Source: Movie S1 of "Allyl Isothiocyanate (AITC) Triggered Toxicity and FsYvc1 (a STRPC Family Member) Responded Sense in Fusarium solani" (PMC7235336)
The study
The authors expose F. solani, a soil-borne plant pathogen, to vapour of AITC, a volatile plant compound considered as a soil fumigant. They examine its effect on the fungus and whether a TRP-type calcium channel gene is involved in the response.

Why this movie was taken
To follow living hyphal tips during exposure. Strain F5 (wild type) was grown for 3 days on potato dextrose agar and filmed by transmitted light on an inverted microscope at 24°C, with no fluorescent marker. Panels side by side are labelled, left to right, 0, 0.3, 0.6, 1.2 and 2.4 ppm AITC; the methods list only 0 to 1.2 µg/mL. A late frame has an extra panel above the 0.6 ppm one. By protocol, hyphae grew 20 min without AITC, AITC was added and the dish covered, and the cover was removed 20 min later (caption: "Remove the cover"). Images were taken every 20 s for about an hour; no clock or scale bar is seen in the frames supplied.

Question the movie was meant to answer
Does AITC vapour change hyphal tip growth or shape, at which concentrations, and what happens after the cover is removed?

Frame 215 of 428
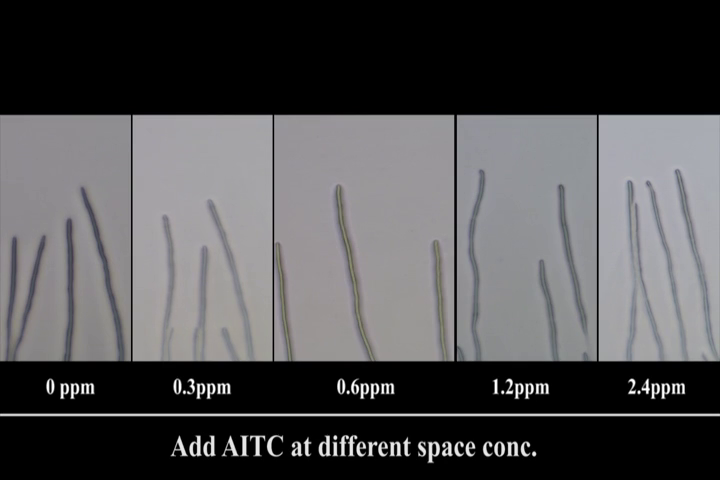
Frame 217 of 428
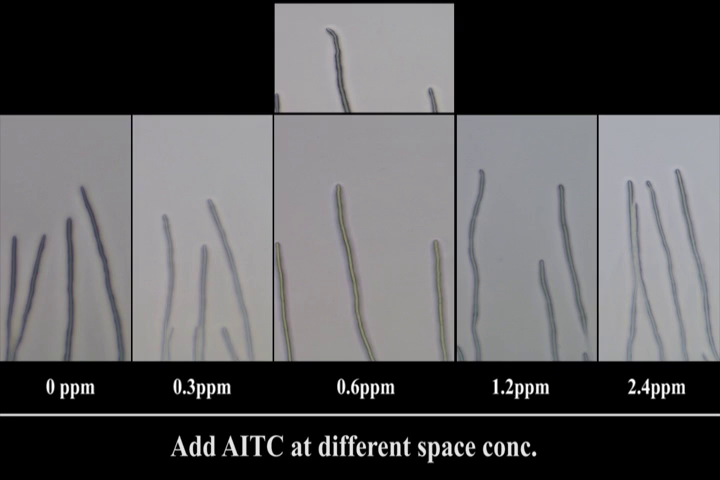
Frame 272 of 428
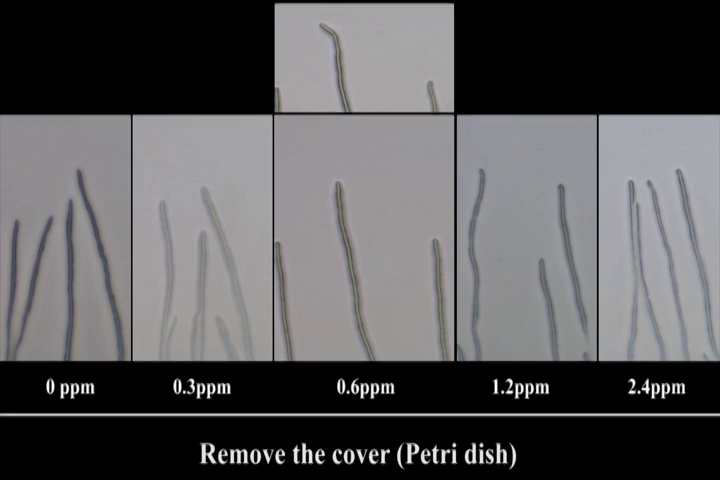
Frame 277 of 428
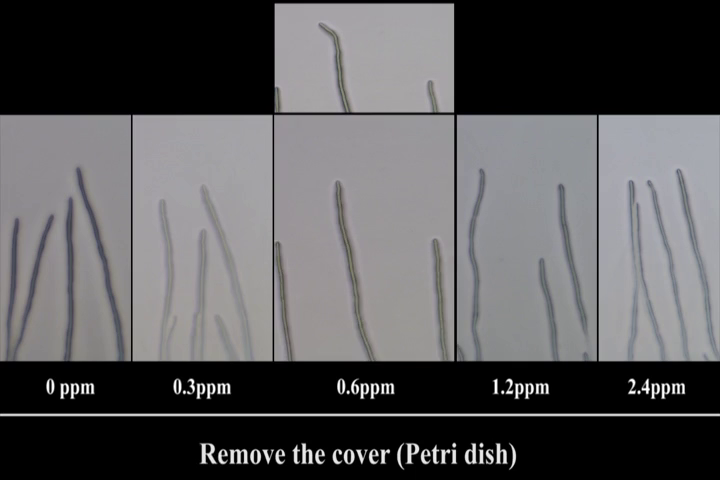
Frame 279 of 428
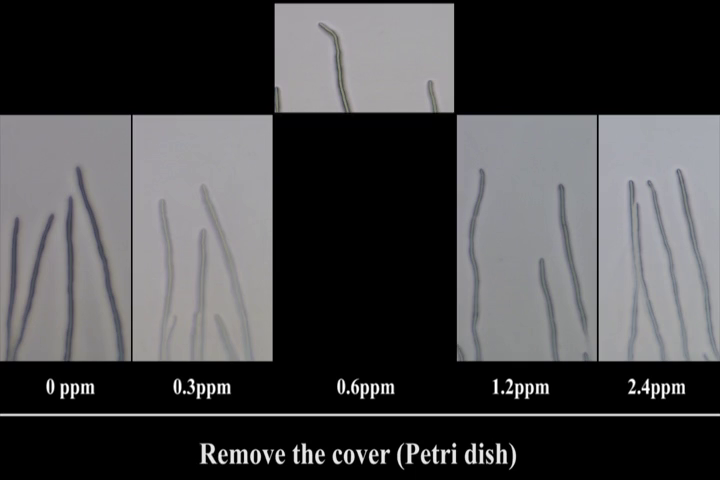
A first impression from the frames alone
Growth direction slips when the apex is nearly stalled, both entering and leaving arrest. A 2.4 ppm apex bends as it stops (about frame 176), a 1.2 ppm tip ends in a small sideways beak, and the 0.6 ppm central tip hooks sideways while restarting at roughly a third of its baseline. The faster 0 and 0.3 ppm tips make no comparably abrupt turns. This suggests axis stability depends on secretion rate: a weak or intermittent vesicle supply may let the secretory focus wander, or turgor may push out the weakest patch of a partly hardened cap. AITC may disturb direction through slowing itself, with no separate effect on polarity. Few hyphae are available, and several slowed tips stay straight.

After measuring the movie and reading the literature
Poisoned fungal tips sometimes bend near growth arrest
When a mustard-oil vapour nearly stops growing fungal threads about half of the measurable tips bend slightly, and one of three that restarted later turned sharply, but slow neighbours stayed straight and the turned tip then held its new line while still slow, so slowness alone is not shown to be the cause.

The decisive test is absent: no hypha was slowed by anything except AITC, and no marker shows the growth machinery. What follows is therefore about shape and timing only.

Hyphae keep a straight course because vesicles are delivered to a stable spot at the apex. The first reader proposed that this spot slips whenever a tip nearly stalls, on entering and on leaving arrest.

On entering arrest, small bends are real. Four of eight measurable slowed tips end bent by at least 14 degrees (one at 0.6, two at 1.2, one at 2.4 ppm), against none of four untreated tips; this favours the reader. But three of eight stay nearly straight and one is uninformative, two of three faster 0.3 ppm tips show transient bends of 16-19 degrees, and a 1.2 ppm tip reached 17 degrees at full speed before any AITC. The bends are stable shapes, yet no larger than bends seen in fast tips.

On leaving arrest, one of three restarting tips turns strongly. The 0.6 ppm central tip restarts near frames 285-290, adds about 8 px close to its old axis, and begins to turn only at about frames 355-370, reaching -48 degrees by the end. Its two neighbours restart as slowly without a comparable turn. The extra panel, the same field later at nearly the same scale, shows the turned tip extending at 0.13-0.17 px/frame, still under half of its baseline, between -33 and -60 degrees. That is one reorientation followed by broad persistence, with some curving back, rather than continued slipping.

Slow growth is therefore not sufficient for a large turn in this movie. Whether it raises the chance of a small one is open. An AITC injury of the apex is my preferred cause but is inference: in Arabidopsis AITC blocks actin-dependent transport and disrupts microtubules, and benomyl in Aspergillus leaves slow hyphae that turn often while others halt.

The source paper already states that the tip changes direction after cover removal and grows along the new line, and Fig. 1F-G show bent tips. Figures 3 and 4 and the supplement add nothing on tips. What it leaves out is the small arrest bends, the delay in one tip, and the straight slow neighbours. The captions also lead the image jumps at 142-148 and 278-288 by several minutes.

Verdict: observation partly confirmed, explanation by speed not supported, main phenomenon in the source paper.

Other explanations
1. Slowness itself destabilises the axis (the reader), about 20%, raised after the check. For: 4 of 8 slowed tips bend at least 14 degrees on arrest, 0 of 4 at 0 ppm; the large turn is at below half speed. Against: 2 of 3 slow restarters keep their axis; 3 of 8 arrested tips stay straight; 2 of 3 faster 0.3 ppm tips and at least one tip before AITC bend as much; slow growth after the turn keeps its direction. The hook is not at the slowest moment, but under 2 px was grown then, so this is weak.
2. Ordinary meandering, about 20%. For: the bends on arrest are within the size seen in fast tips; 1.2 left was wavy beforehand. Against: the 0.6 hook (31 degrees per 6 px) exceeds every verified fast-tip turn (up to about 20), and the authors report abnormal tips in most fields.
3. Weakest patch of a partly hardened cap yields under turgor, about 15%. For: sorbitol arrest thickens the apical wall in Aspergillus; bends on arrest, narrow 2.4 apex. Against, for the hook: the tip had already grown about 8 px past its arrested cap.
4. Artefact: rejected for the hook; focus, compression and contact between hyphae can still account for part of the 10-20 degree bends.

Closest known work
PMC7235336 (source, opened) is nearest: direction change after cover removal and growth along the new line are stated. Left as new: small bends on arrest (4 of 8), the delay of the turn after restart (1 tip), and straight slow neighbours (2 of 3).
PMC9882835 (opened in passages): Aspergillus with benomyl, slower cells with frequent turns, others halted. Same pairing of slowing and turning; other drug and fungus, repeated turns.
PMC12704382 (opened): vesicle-cluster roundness correlates with elongation rate in Botrytis; cites Ashbya crescents in slow tips. Basis for the reader's mechanism; no turning in the passages read.
PMC8092280 (opened): species trade-off in narrow channels; slower growth goes with better kept polarity. Differs in direction from the reader's prediction, but compares species.
PMC3470553 (opened): calcium channel mutants misplace the Spitzenkoerper and lose axis.
PMC8546852 (opened): cites Spitzenkoerper position anticipating turns.
PMC4691101 (opened): AITC on actin transport and microtubules in Arabidopsis; no fungi.

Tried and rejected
My first reading that only 2 of 9 tips bend and that the 1.2 beak is measuring error: withdrawn, since repeat measurement finds the beak stable at -14 to -22 degrees. My claim that the turned tip holds a fixed -50: narrowed to -33 to -60. Automated final-shape curvature finds the hook (positive control) but fails at crossings and bad starts; peaks of 26, 31, 60 and 72 degrees in 0a, 0.3b and 2.4L were rejected, as was a 26 in 0.3c before AITC, near the lower end of the trace, whose cause I did not establish. Headings of arrested tips from displacement are dominated by panel drift. Late extra-panel headings are unreliable at the top edge. 0b, 0c and 0.3b were lost at crossings. No scale in um; speeds relative. Short-window speeds of the 0.6 tip are noisy, including apparent headings of -36 to -54 just after the frame 280 interruption that the final shape does not show.

